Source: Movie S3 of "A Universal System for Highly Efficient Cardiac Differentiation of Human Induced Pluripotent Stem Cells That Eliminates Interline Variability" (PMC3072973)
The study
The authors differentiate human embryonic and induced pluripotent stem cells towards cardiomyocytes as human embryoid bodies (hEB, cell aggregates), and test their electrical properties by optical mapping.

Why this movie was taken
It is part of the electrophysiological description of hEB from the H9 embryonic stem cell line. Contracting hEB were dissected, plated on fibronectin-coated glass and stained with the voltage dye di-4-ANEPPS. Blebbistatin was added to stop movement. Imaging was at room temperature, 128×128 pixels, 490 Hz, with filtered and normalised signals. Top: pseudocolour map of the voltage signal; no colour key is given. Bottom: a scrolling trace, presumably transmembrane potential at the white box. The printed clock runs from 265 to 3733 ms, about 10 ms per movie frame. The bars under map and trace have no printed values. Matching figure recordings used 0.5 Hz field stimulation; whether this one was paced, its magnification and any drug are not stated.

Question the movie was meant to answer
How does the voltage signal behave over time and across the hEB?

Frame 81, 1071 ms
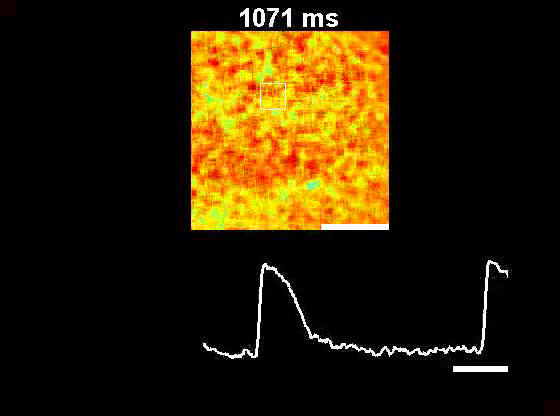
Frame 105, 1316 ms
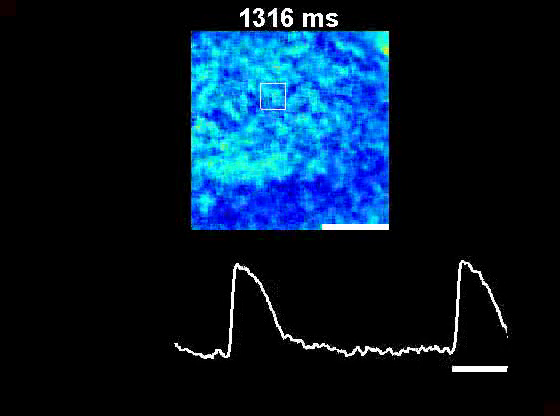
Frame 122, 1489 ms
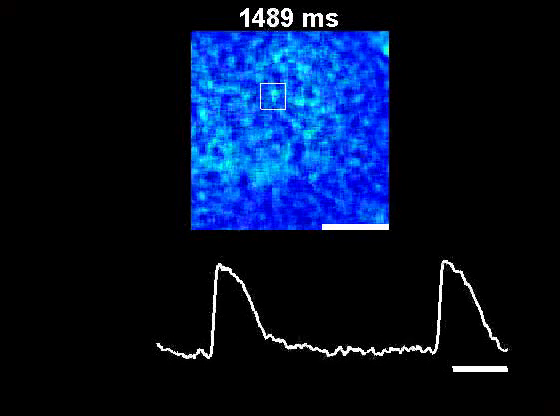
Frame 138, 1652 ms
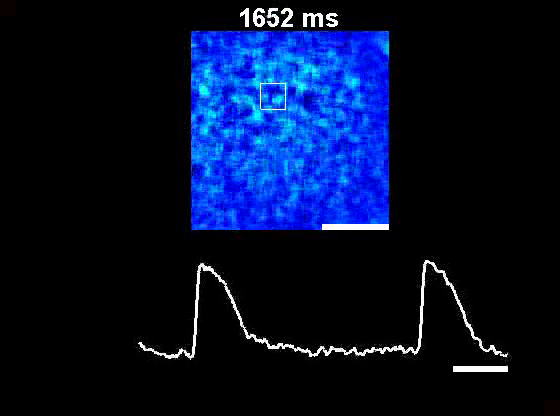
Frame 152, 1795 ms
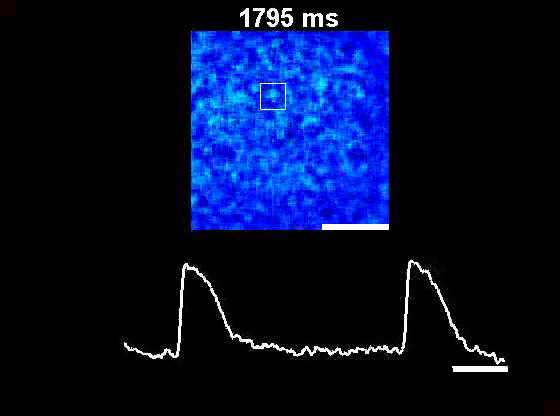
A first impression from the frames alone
One fixed focus seems to repolarise earliest in both beats, flicker above its neighbours in diastole, and end as the persistent bright patch. Seen in frames: a spot at nearly this place falls ahead of its neighbours at 1040-1071 ms and again at 3029-3152 ms. Spots at nearly the same place read high in several resting frames (about 1744, 2101, 2407-2438 and 2632 ms), and the patch that grows from about 3621 ms and persists at 3733 ms sits there too. My notes treated the diastolic speckle as placeless noise and the final patch as a one-off, so this recurrence is unexplained. Inference: a cell group with a less negative rest and a shorter action potential (nodal-like cells, or myocytes loaded by non-myocytes) would read lower on the plateau side and higher at rest. A weak-signal spot would do the same after normalisation, and that is the simpler explanation. I judged the match by eye from contact sheets.

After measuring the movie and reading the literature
A real repeating spot, but probably an artefact
One small fixed spot in a single recording of a beating cell cluster differs from its surroundings in the same way on both recorded beats; its signal looks like a delayed, beat-locked dip, more likely optical than electrical, but the cause could not be tested directly.

The tests that would settle the cause (raw fluorescence, displacement, more beats) cannot be run here: only a normalised colour movie of two beats exists. What follows separates the seen from the inferred.

Seen: one spot, in one recording, differs in both beats. Expected local peaks fall at one position in 15 of 17 checked frames. Against 29 same-size discs in its band it is lower than all during both repolarisations and higher than all in diastole and in the last frames. Its residual repeats between beats as well as or better than all but 2 of 184 sites. So the recurrence the reader noticed is real. 'Flicker' is too strong: rest is steadily raised, fast noise is not, and individual bright spots occur no oftener than at the best other site (4 vs 5 of 21 frames).

Neither explanation offered fits well. A dim spot should be noisy with a reduced upstroke; this one has low fast noise and normal amplitude. Cells with depolarised rest and a short action potential would not sink below their surroundings afterwards, although that undershoot is modest (z -1.6 and -1.8). The spot does not fire first.

The waveform is a normal upstroke and early plateau, then a dip that steepens 160-210 ms later and outlasts the action potential. The Methods subtract a cubic from each signal and rescale it. One dip per beat through that cubic produces early fall, undershoot, raised rest and rising end together, and predicts held-out data better than earlier repolarisation (12.3 and 11.9 vs 18.9 and 16.7). The reader's separate features are therefore probably one event seen through processing.

Inferred: the dip is slight movement at a ragged border. Published optical mapping describes motion as sparing the upstroke and distorting repolarisation and baseline. Several results weaken this. The dip model also wins at 133 of 206 other sites; the opposite-signed strip above holds in only 6 of 14 columns and fits a longer action potential as well; two nearby sites want a dip starting much earlier; and stillness was confirmed visually by the authors. A real after-hyperpolarisation would look the same. Compression may also have shaped the patch, which largely fills one video block. I put movement at 45% and a true electrical difference at 30%.

A side result: captioned H9, the movie's trace matches Figure 8A c, captioned CBiPSC6.2 (r 0.965 on 22 diastolic points digitised by eye), whose phase image puts the spot in the patchy fringe below the dark core. The paper does not report the spot.

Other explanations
1. Real electrical difference: a few cells with a shorter action potential and a following hyperpolarisation (about 30%). For: lowest of all 29 discs in both repolarisations at normal upstroke time; points a-e opposite; regional AP differences are known in hESC clusters. Against: a simple shift of repolarisation predicts no undershoot (+9.5, +4.3; observed -15.7, -21.0) and loses the held-out test; so sharp a step in tissue activated in step with its surroundings is hard to square with coupling (inference, not measured).
2. The first reader's version, nodal-like or non-myocyte-loaded cells with depolarised rest (about 5%, a subset of 1). Against: no early firing, normal amplitude, undershoot. Rest is not absolute here: scaling and offset alone give +11 of the +18, though the remaining +7 is unexplained by that.
3. Weak signal enlarged by normalisation, the reader's simpler choice (about 5%). For: across the map noisier sites have higher rest (r 0.74). Against: fast noise near the 12th percentile, normal amplitude, scale-plus-offset fit fails (20.1 held out). Raw brightness is untested.
4. Speckle or video compression (about 10%). Against: same phase in both beats. For: the end patch spans about x 304-322, y 180-192 in the video, mostly one 16-pixel block; compression may have sharpened its shape and steps, though its top edge (178-180) is not on a block line.
5. Light from layers at different depths, or other optics (about 10%): untested.

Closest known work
Nearest: PMC4700458 (opened, passages read; same group, di-4-ANEPPS, blebbistatin, 5x5 box filter). Same: AP shape differs between regions within hESC clusters. Differs: APs are similar over about 100 µm and differ at larger scale; cluster borders were traced by hand; no isolated spot with undershoot and raised rest in the passages read.
PMC10952556 (opened, passages): small motion distorts baseline and repolarisation but largely spares the upstroke. Same time pattern; differs: contracting whole hearts.
PMC7264405 (opened, passages): intensity change from motion, and residual contractile motion under blebbistatin; differs: rabbit hearts.
PMC13481002, PMC10487143, PMC6754438: search results only, not opened.
Left as new: only that one tens-of-microns spot at an hEB border repeats over two beats, cause unknown.

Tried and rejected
- Chance speckle: rejected by matched discs and beat-to-beat residual; the bright-spot count alone (4 of 21 vs a maximum of 5) would not have rejected it.
- Weak-signal spot: rejected on noise, amplitude and fit, without raw brightness.
- Earlier repolarisation alone: loses the held-out test in both directions.
- Mirror-image strip as proof of movement: withdrawn. Only 6 of 14 columns are clearly opposite, and a longer action potential explains the strip as well.
- Bump fit as proof of motion: withdrawn. It wins at 133 of 206 sites and does not separate optics from voltage.
- Pacemaker site: upstroke lag 0; wave enters from lower right.
- Fig 7A as matching figure: rejected; Fig 8A matches.
- S4 as Fig 8B: box and spacing look similar, trace shapes differ; no claim.

